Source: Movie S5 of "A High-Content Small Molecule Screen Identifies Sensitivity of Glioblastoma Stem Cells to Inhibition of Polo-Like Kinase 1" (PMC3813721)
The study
The authors grow human glioblastoma-derived neural stem (GNS) cells and genetically normal human foetal neural stem (NS) cells as adherent monolayers, and use live-cell imaging to compare their responses to a library of 160 small molecule kinase inhibitors.

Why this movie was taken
It follows up one library compound, J101 (JNJ-10198409, sold as a PDGF receptor tyrosine kinase inhibitor), in G7, a GNS line from a further tumour. Movies S4 and S5 share one caption, G7 with "DMSO and J101, respectively", so this one should be J101 and Movie S4 the DMSO (solvent) control; the frames carry no label. Movies S2 and S3 are the matching pair for the normal NS line CB660. The dose is not stated for the movie; the screen used 100 nM. Single panel, label-free phase contrast in grey, no fluorescent marker, from an Incucyte live-cell imager. The paper's time-lapse images were taken hourly; no clock or scale bar is printed, and some frames are repeats.

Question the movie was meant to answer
How do the shape, division and number of G7 cells change over time with J101, if at all?

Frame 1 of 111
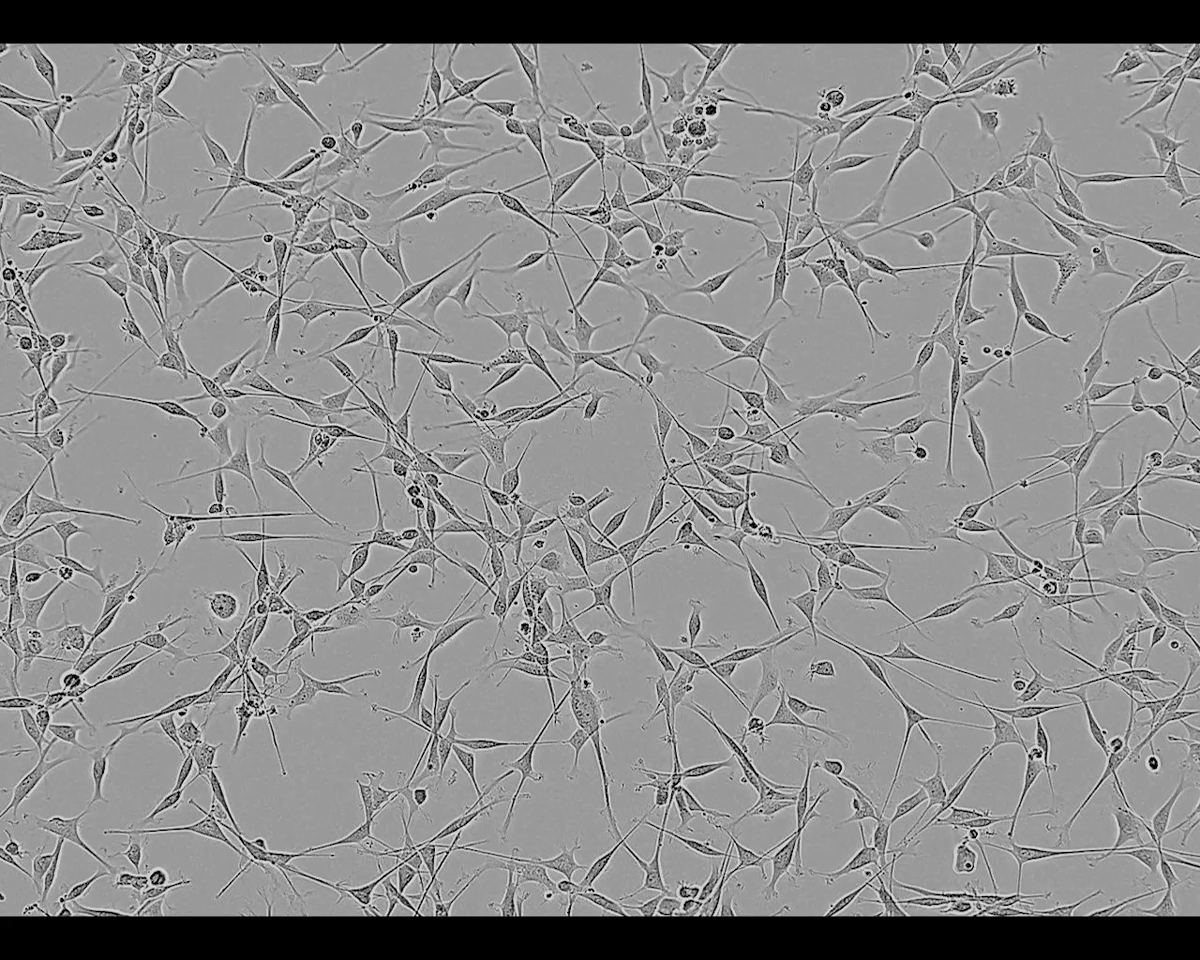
G7 cells are glioblastoma-derived neural stem cells growing as an adherent monolayer, usually on laminin in EGF and FGF-2, which keep such cells cycling and undifferentiated. Each cell holds its shape through integrin adhesions, actin at its spreading tips and microtubules along its processes. To divide, a cell of this kind normally loosens its adhesions, rounds up, builds a spindle, splits and re-spreads, typically within one or two hours, so hourly imaging should catch a normal mitosis in only a frame or two.

The experiment asks what J101 does to that cycle. If it acts only through PDGF receptors, growth might merely slow, since EGF and FGF-2 could sustain it; if it also hits a kinase needed for mitosis, rounded cells should accumulate and persist.

At this point the culture looks mostly healthy and in interphase. Most cells are flat, bipolar or multipolar, with long thin processes that cross neighbours in a loose network, and open substrate leaves room for growth. A minority are round: some, smooth and compact, may be mitotic, while small dark or granular clusters are probably dying cells and debris. One still cannot separate these, nor show any drug effect, and time since dosing is unknown.

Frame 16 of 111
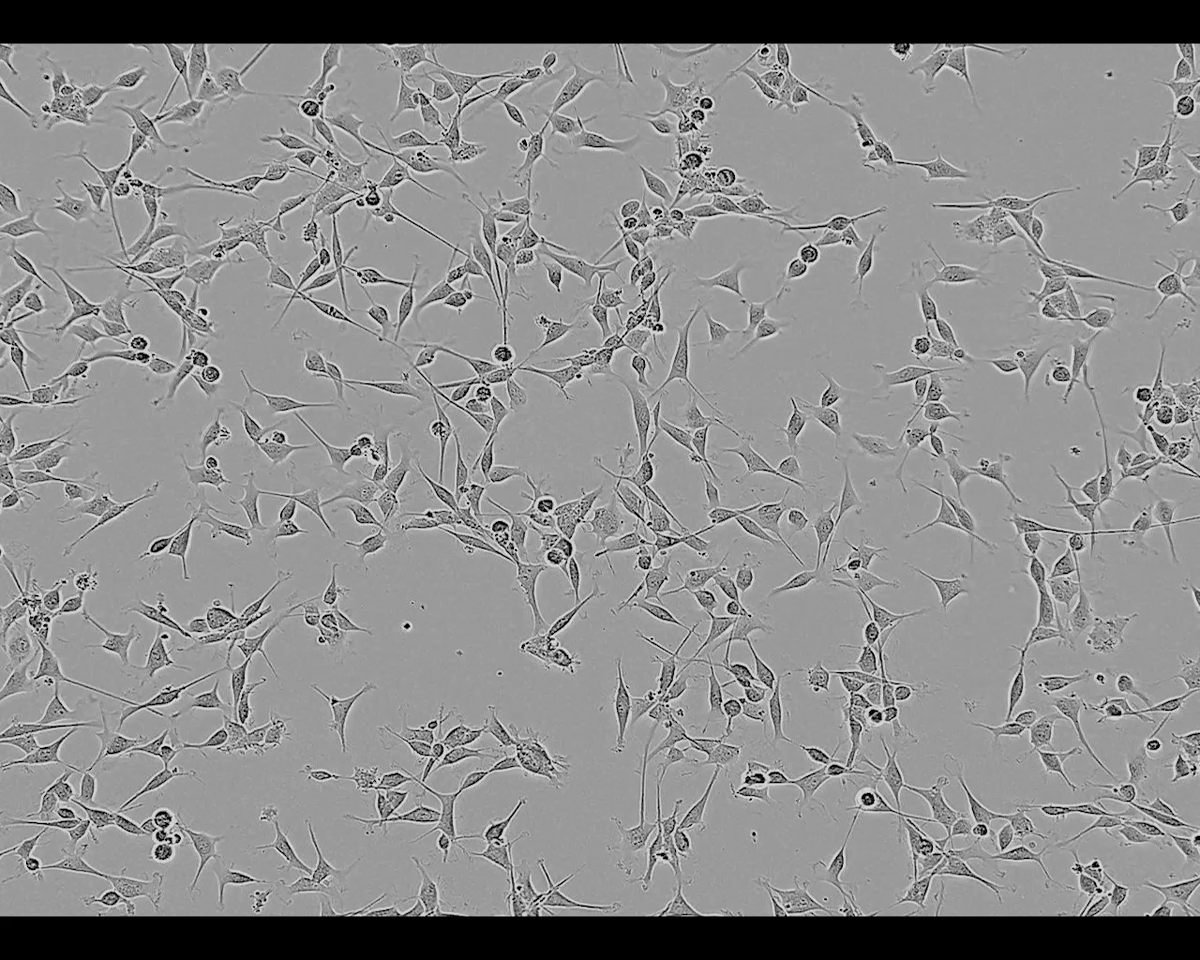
The G7 cells abruptly pull in their long processes and the monolayer's network breaks up. Through frame 11 they keep their extended, crossing shapes. By frame 13 processes have shortened across the whole field, with total process length down by about 40%, and by frame 16 many cells are stubby or polygonal, gathered in clumps and short chains with bare substrate between. One large granular cell keeps its place but loses its long tail, ending compact with a fringe of short spikes, perhaps retraction fibres still anchored to the substrate.

So sudden and synchronous a change, after a steady period, suggests that J101 was added between frames 11 and 13, making the earlier frames a pre-treatment baseline. The DMSO culture's field jumps at the same step, as if both were handled together, yet its cells keep their processes. Handling or a medium change alone is therefore an unlikely cause. J101 probably acts on interphase cells within one imaging step, through shrinking microtubules, rising actomyosin contractility or lost tyrosine-kinase signalling at adhesions; the movie cannot say which.

Dark, smooth, round cells rise from about 30 to 50, but most cells remain attached, so mitotic arrest is not yet shown.

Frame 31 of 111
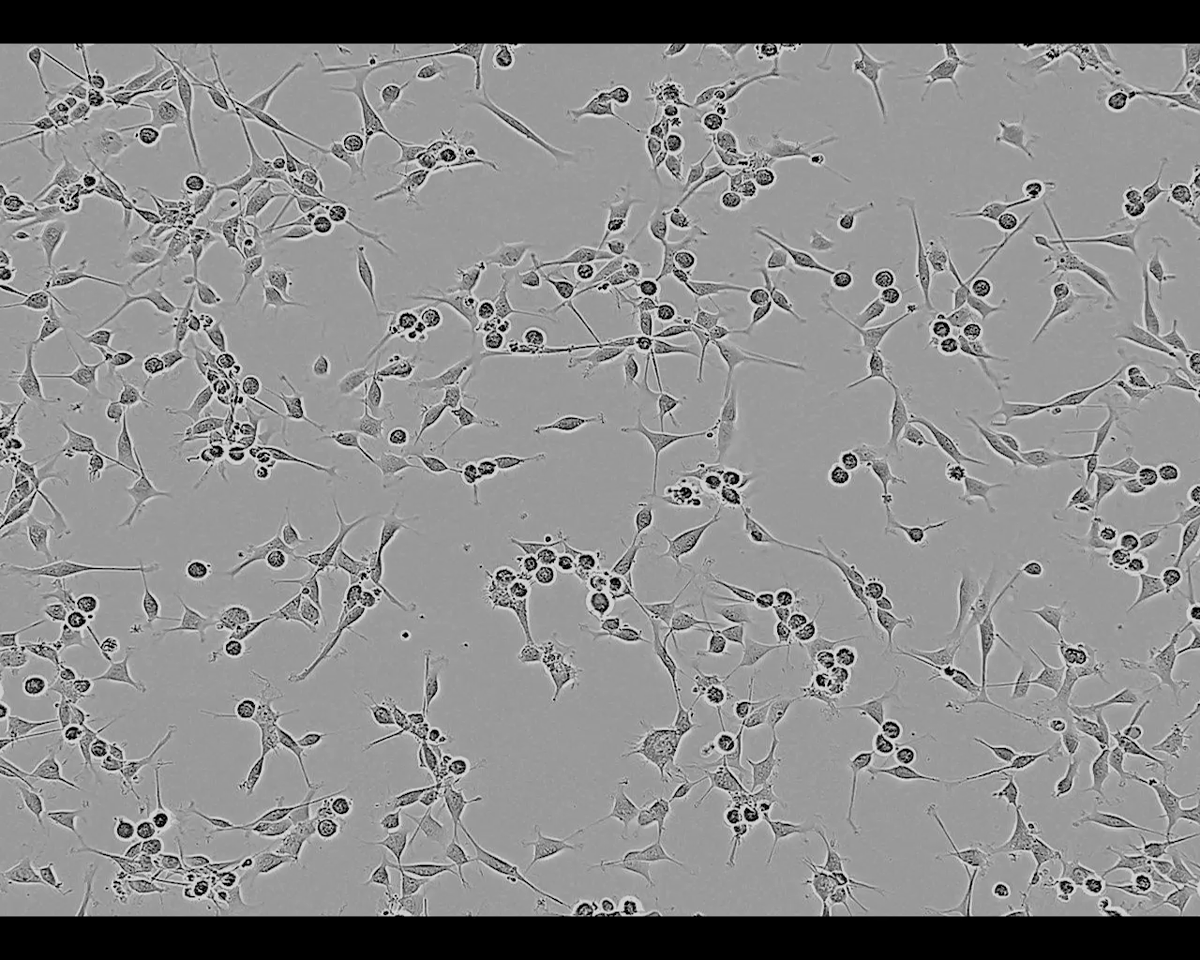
G7 cells are now rounding up faster than they divide or re-spread, so compact, dark, smooth-edged spheres build up from about 50 to 130, often in chains and clusters. The rise is gradual, as expected if an unsynchronised population enters mitosis cell by cell and stalls there. Normal divisions would leave only a few round cells at any moment, and the DMSO culture holds under 50 at this stage. J101 probably disturbs the spindle, through a mitotic kinase or tubulin, keeping the spindle checkpoint active; blocking PDGF receptors alone would not readily explain this. Individual cells cannot be followed securely, however, and detachment or early death could also round them. Granular, blebbed clusters suggest that some cells are dying.

The flat cells still migrate and some extend long processes by frame 19, so interphase microtubules have not collapsed outright. The network does not recover, though: total process length stays about 40% below its earlier level throughout, while the DMSO culture keeps its own. J101 therefore probably has a second, lasting effect on interphase cell shape, separate from the later rounding.

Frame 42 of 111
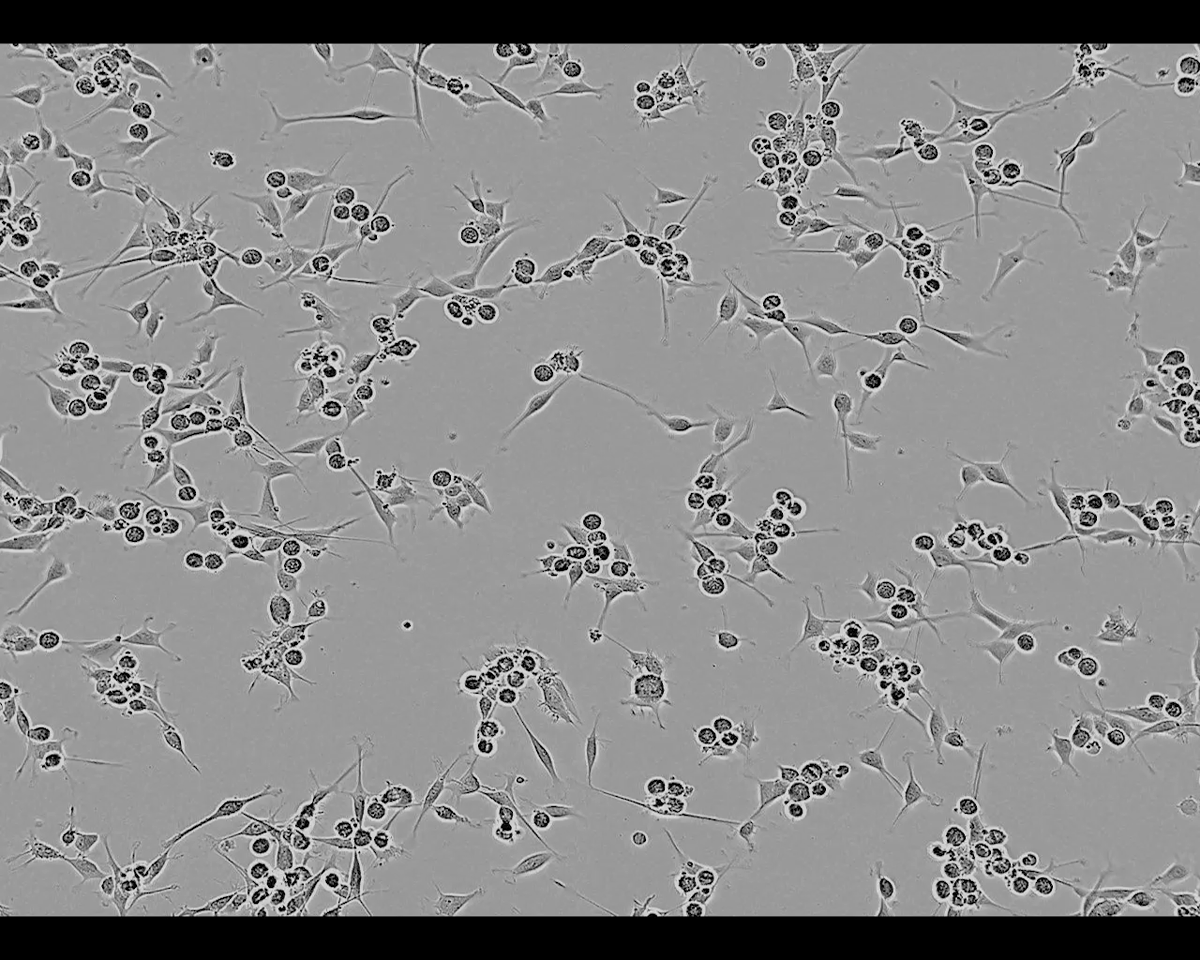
G7 cells keep leaving the flat, spread state without a matching return, so the culture is shifting from mainly interphase cells toward round ones. Smooth spheres have increased again, flat cells have thinned out and more substrate lies bare. This gradual shift fits continued entry into mitosis with a blocked exit. A few spheres contain a dark central band, perhaps aligned chromosomes, but phase contrast cannot confirm this or show whether the spindle is normal.

The round cells also gather into compact groups of about four to a dozen, often attached to flat cells. Having lost most of their substrate grip, they are probably held by cell-cell adhesion and dragged together as spread neighbours move and contract; local daughter production is a weaker explanation, since spread daughters do not build up. Granular, blebbed bodies within several groups suggest that some arrested cells are dying, although widespread lysis is not evident. The remaining flat cells still extend long processes, so their interphase cytoskeleton still works.

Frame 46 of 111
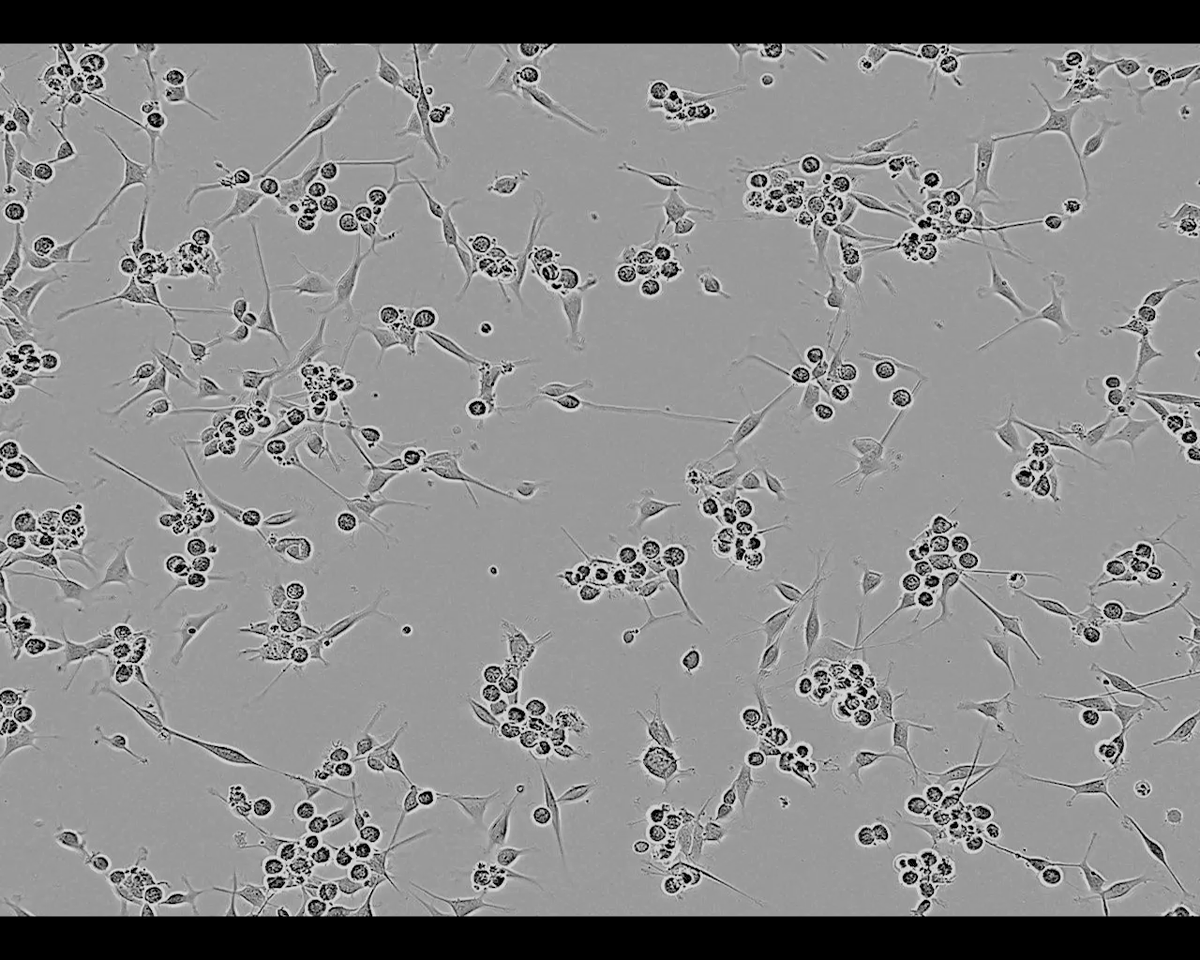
G7 cells still fail to clear the round state, but the main change over these few hours is packing rather than a clear rise in number. Next to the large granular cell, a loose chain of round cells is drawn into a compact rosette of about a dozen, while flat neighbours shift around it. Weakly anchored spheres probably stick to one another and are pulled along by spread cells that still have traction, which supports the earlier gathering explanation. No wave of paired daughters re-spreads, consistent with a block before mitotic exit, although individual spheres cannot be timed.

One cell is probably dying at the top of a central cluster. At frame 44 it bears a pale, thin-walled balloon; by frame 46 the balloon is gone, but dark granules with a faint pale rim remain at the same site. The envelope could have ruptured, or it could be a large bleb that has been drawn back in. One example says little about the death rate. The large granular cell stays attached, becoming smoother and then spiky again, so it still remodels its edge.

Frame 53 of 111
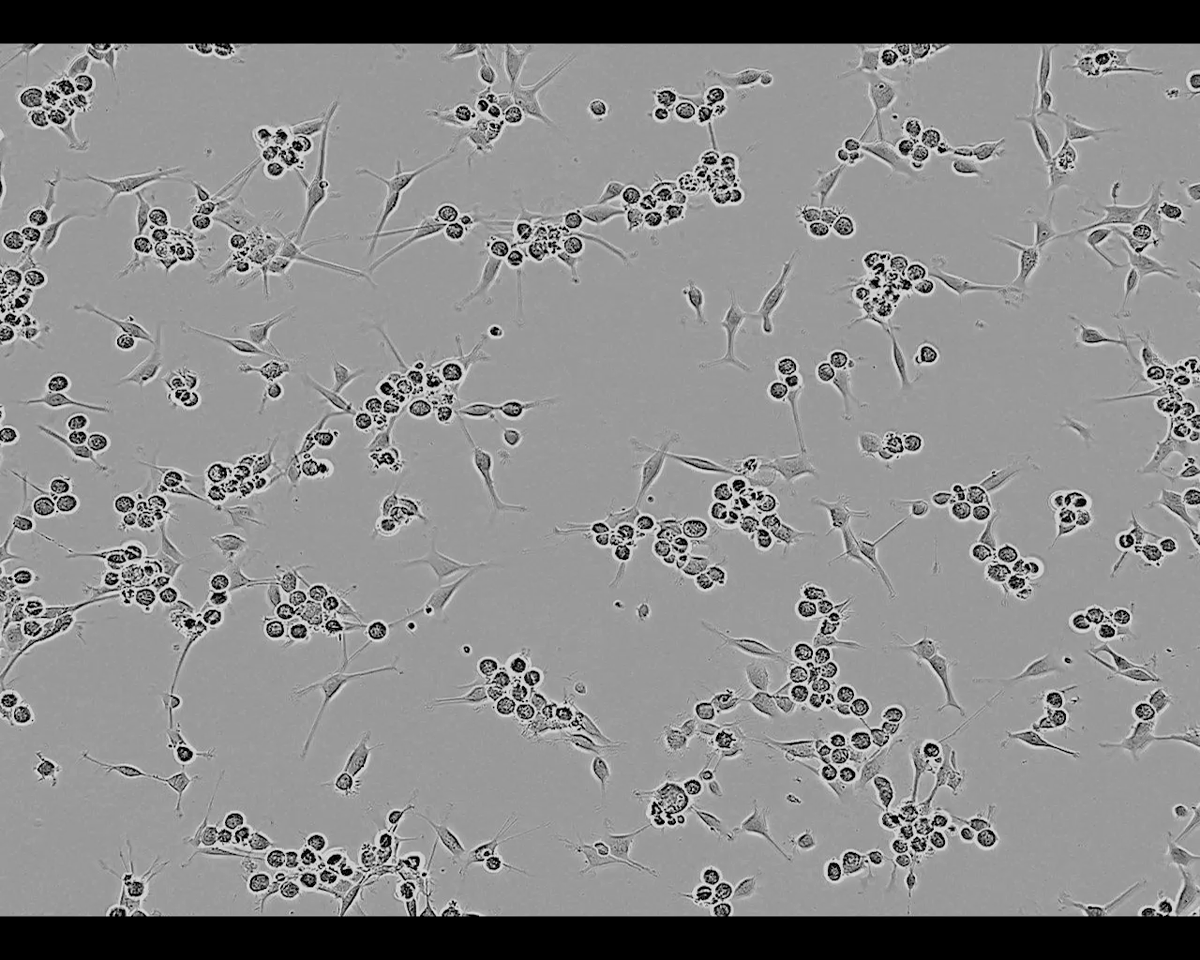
G7 cells remain caught in the round state, and the groups of stalled cells keep consolidating. Near the middle of the culture, a chain of spheres strung along flat cells shortens within a few frames into a dense cluster, and fewer spheres now sit alone. Flat cells probably supply the traction while the weakly anchored spheres adhere to one another, so bare substrate widens without requiring many cells to be lost.

The large granular cell is now rounder and smoother, with small round cells and granular fragments stuck to its side. It may be losing its own adhesions, though whether it is entering mitosis or deteriorating is unclear.

The balloon at the top of the central cluster swells again. It has returned at the site of the granular body by frame 49, persists at frame 51 and has shrunk to a faint rim by frame 53. This looks like one dying cell pushing out and losing a giant bleb repeatedly, rather than a second cell bursting. Most spheres stay intact, and no wave of spread daughters or of enlarged, flat cells from mitotic slippage appears. Death is therefore probably slower than entry into the round state.

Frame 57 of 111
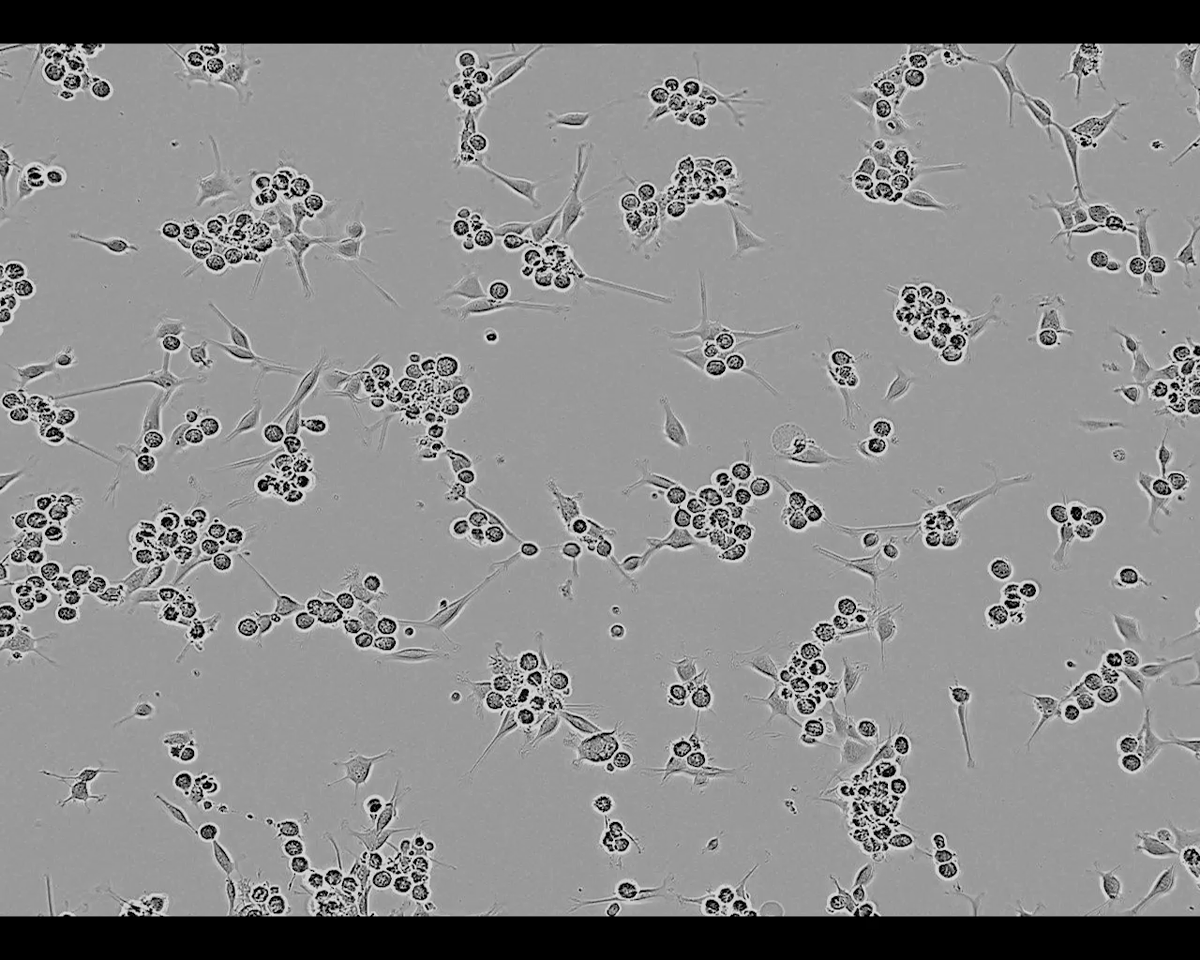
G7 cells remain stalled in the round state, and more of them are being gathered into shared clumps. On the left side of the culture, several small groups merge into one mass of well over a dozen spheres. Nearby, elongated flat cells have spheres attached at their tips, consistent with spread cells supplying the traction. Those flat cells still form long processes, but no wave of spread daughters appears.

A pale, thin-walled balloon inflates once more: a small granular body beside a flat cell at frame 55 carries it by frame 57, with dark remnants inside. It lies close to where the earlier balloon shrank, so this is probably the same dying cell. Repeated swelling means that its envelope is not simply torn open; giant blebbing or slow osmotic swelling late in apoptosis would fit. A fainter balloon lies at the lower edge.

The large granular cell probably was not entering mitosis or failing, as I suggested: it flattens between neighbours by frame 55, moves to the nearby cluster and leaves most of its attached spheres behind.

